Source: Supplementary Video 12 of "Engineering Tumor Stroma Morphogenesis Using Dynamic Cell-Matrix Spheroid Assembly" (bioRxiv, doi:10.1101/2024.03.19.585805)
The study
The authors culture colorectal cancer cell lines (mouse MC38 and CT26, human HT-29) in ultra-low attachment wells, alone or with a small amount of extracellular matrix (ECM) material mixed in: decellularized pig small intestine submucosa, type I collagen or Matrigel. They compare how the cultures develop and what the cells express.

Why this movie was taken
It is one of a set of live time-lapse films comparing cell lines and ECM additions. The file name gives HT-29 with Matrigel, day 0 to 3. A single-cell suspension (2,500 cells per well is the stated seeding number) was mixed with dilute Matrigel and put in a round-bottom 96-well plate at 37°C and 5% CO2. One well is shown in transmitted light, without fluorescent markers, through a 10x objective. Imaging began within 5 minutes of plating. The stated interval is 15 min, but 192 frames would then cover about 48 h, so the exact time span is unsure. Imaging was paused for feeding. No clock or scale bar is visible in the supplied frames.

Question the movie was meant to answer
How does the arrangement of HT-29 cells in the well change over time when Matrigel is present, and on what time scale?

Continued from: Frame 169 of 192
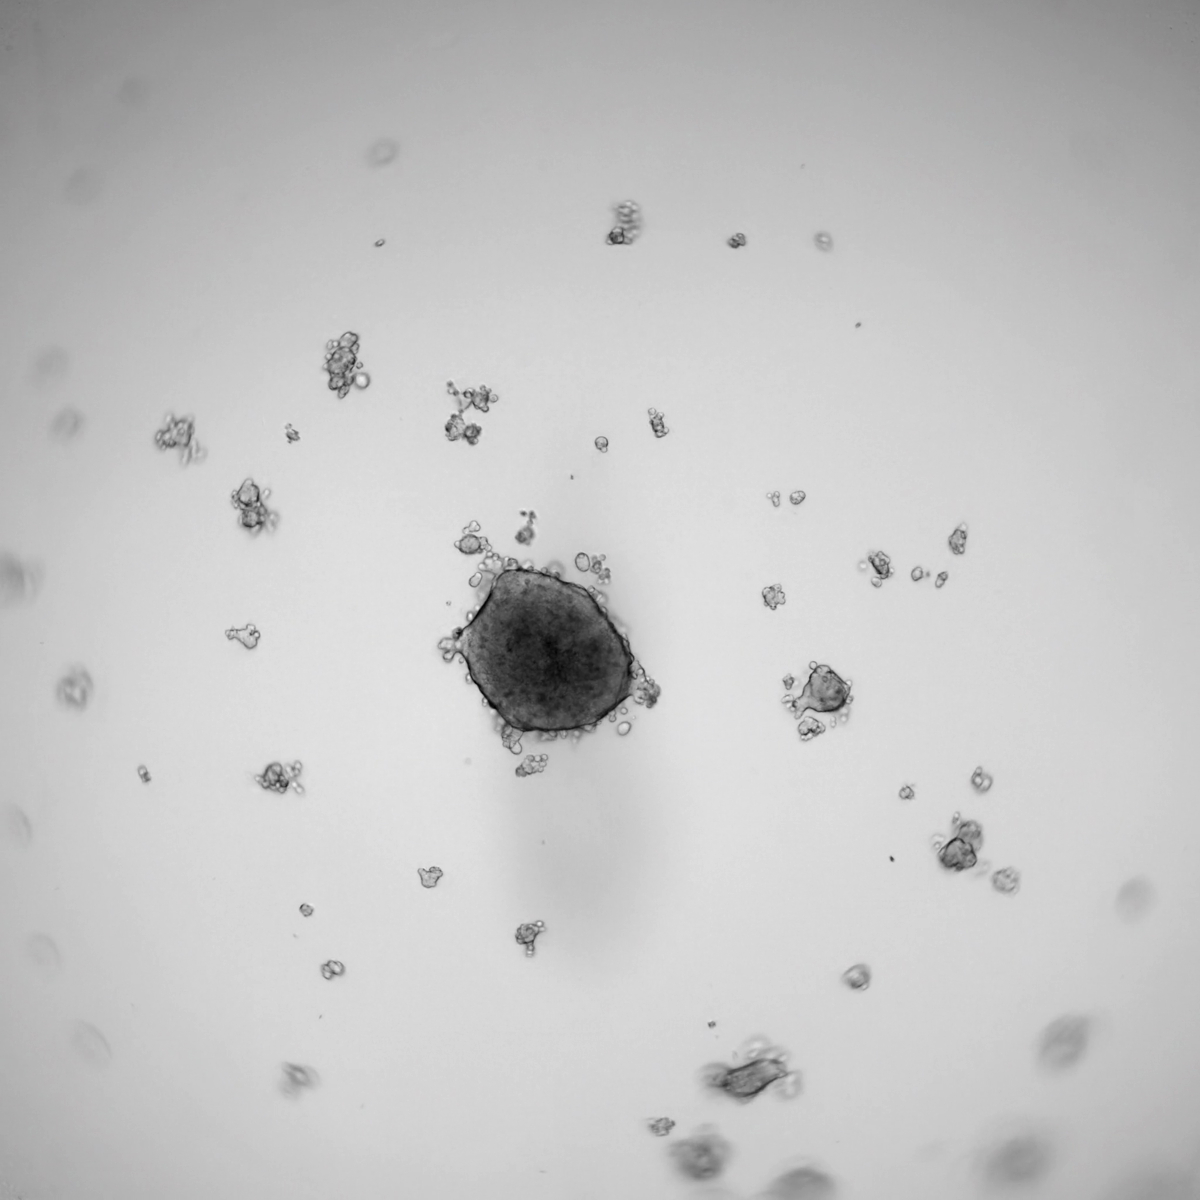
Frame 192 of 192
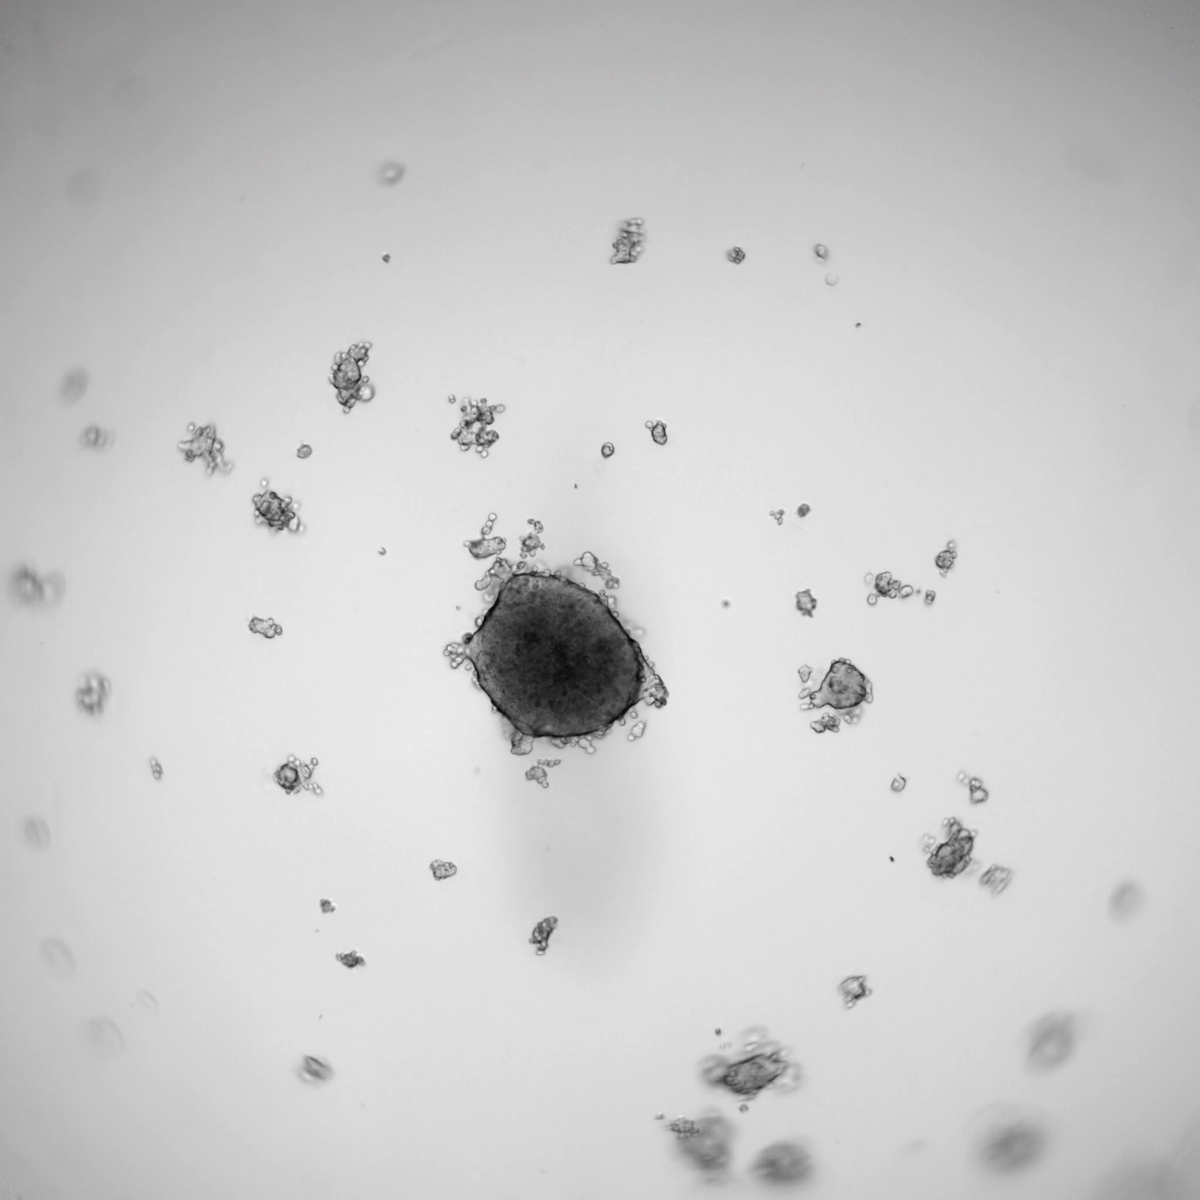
The HT-29 spheroid ends the film as a cohesive, nearly settled tissue, while its satellites still fuse. Over nominally six hours it enlarges by only about 5% and darkens a little more, perhaps through division or thickening, and its blunt corners and beaded margin persist. Small groups touching it are not drawn in, so adhesion there is probably weak.

The two touching left clumps lose their cleft by about midway, and a loose pair above the spheroid meets late. The two-lobed lower-right satellite draws its lobes closer and turns lumpy, but they can still be told apart. Small tissues thus still trade exposed edge for shared contact. The isolated body that had broken into pieces rounds up again within about two hours, which fits blebbing, or division with the daughters staying together, better than terminal apoptotic fragmentation.

Left-hand clumps, the neighbouring satellite and the spheroid itself all shift the same way, while several clumps beyond that satellite keep moving toward it, as if all slide to a low point on that side. Specks stay put, so this is not camera drift; weak flow remains possible.

On the nominal clock, gathering took under an hour and fast compaction ended by about nine hours; capture and remodelling took the rest. The study's matrix-free HT-29 well instead ends with one round spheroid and almost no satellites, so Matrigel probably leaves aggregation in several pieces.

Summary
HT-29 cells that cannot grip the plastic gather by sinking down the bowl, hold one another, and then contract and fuse, probably through E-cadherin bonds and cortical actomyosin (neither is labelled). In other epithelial lines, blocking E-cadherin or actin makes young contacts less stable (PMC6361217). Times are nominal, at 15 min per frame; feeding pauses or a full three-day span would lengthen them.

Dispersed cells formed a loose, branched raft within about 30 min. From about 2 to 4 h the raft pulled into local clumps, opening holes and shedding pieces. Contacts then formed faster than they failed: clefts closed, cells probably stacked, and the raft was one continuous tissue by about 5 h. A compact spheroid with a smooth dark contour appeared by about 9 h, when its footprint stopped shrinking.

From about 10 to 30 h it grew largely by capturing clumps, which bonded and then slowly blended in. From 24 h to the end its footprint rose by between a third and two fifths, first with captured clumps and later without large ones. Its body also passed about a third less light at the end than at 24 h, so division, thickening or both probably contributed. By about 48 h it was rounder but blunt-cornered, with satellites still fusing around it.

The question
The movie answers this largely for one well. It clearly shows the sequence and relative timing: dispersed cells (frame 1), loose raft (2–3), uneven contraction (9–17), continuous tissue (22), compact spheroid (36–44), capture and fusion (44–121), then slow rounding and darkening (145–192). On the nominal clock, gathering takes under an hour, fast compaction ends by about nine hours, and remodelling takes more than a day. Aggregation is incomplete, since about thirty satellites remain in frame 192.

The study's matrix-free HT-29 film gives a comparison. There, cells form one nearly round, close-packed disc by frame 3, and almost none stay on the slope. That disc takes until about frame 28 to lose half its frame-9 footprint, and stops shrinking only near frame 70; here the raft halves by about frame 19 and stops near frame 36. With Matrigel, then, the raft is branched, contracts about twice as fast and leaves many separate clumps. In the collagen I and intestinal-matrix films the cells remain spread across the well in many clusters, so Matrigel lies between these and no matrix.

These are single wells. Cell number in the raft and clumping at plating may differ, and the matrix is invisible. Absolute times stay uncertain because the interval and total span disagree.

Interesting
First, Matrigel seems to speed contraction of the raft while preventing complete gathering. Integrin bridges could do both, by making cells grip early, before they have all reached the bottom. Confidence is moderate, with one well each. Repeat wells with labelled Matrigel, a dose series and integrin-blocking antibody would test it.

Second, round cells remain outside the smooth contour of the spheroid and satellites, from about 9 h to the end. The tissue may exclude weakly adherent, dividing or dying cells. The pattern is clear, and a similar beaded margin appears without matrix, so Matrigel is not required; the cause is unknown. E-cadherin imaging with live caspase, membrane-integrity and mitosis reporters would separate these. The matrix-free spheroid also darkens and grows by about a fifth after 24 h without capturing anything, which supports growth as one source of the late change here.

Third, the dark seam under the rod-shaped clump lasted about 5.5 h after contact, against about 2.5 h for a small flank clump, though both stood out as bumps for longer. Prior compaction may slow fusion. Confidence is low to moderate, because size, geometry and hidden depth differ too. Fusing pairs of matched size but different age, with and without myosin inhibition, would test it.

Fourth, a satellite beside the spheroid moved steadily outward from about 30 h to the end, by roughly four cell diameters relative to it, while most clumps moved inward. Slope or flow explains this better than attraction to the spheroid through matrix, but I am only moderately sure. Inert beads of similar size and density, with labelled Matrigel and matrix-free wells, could distinguish slope, flow and matrix pull.

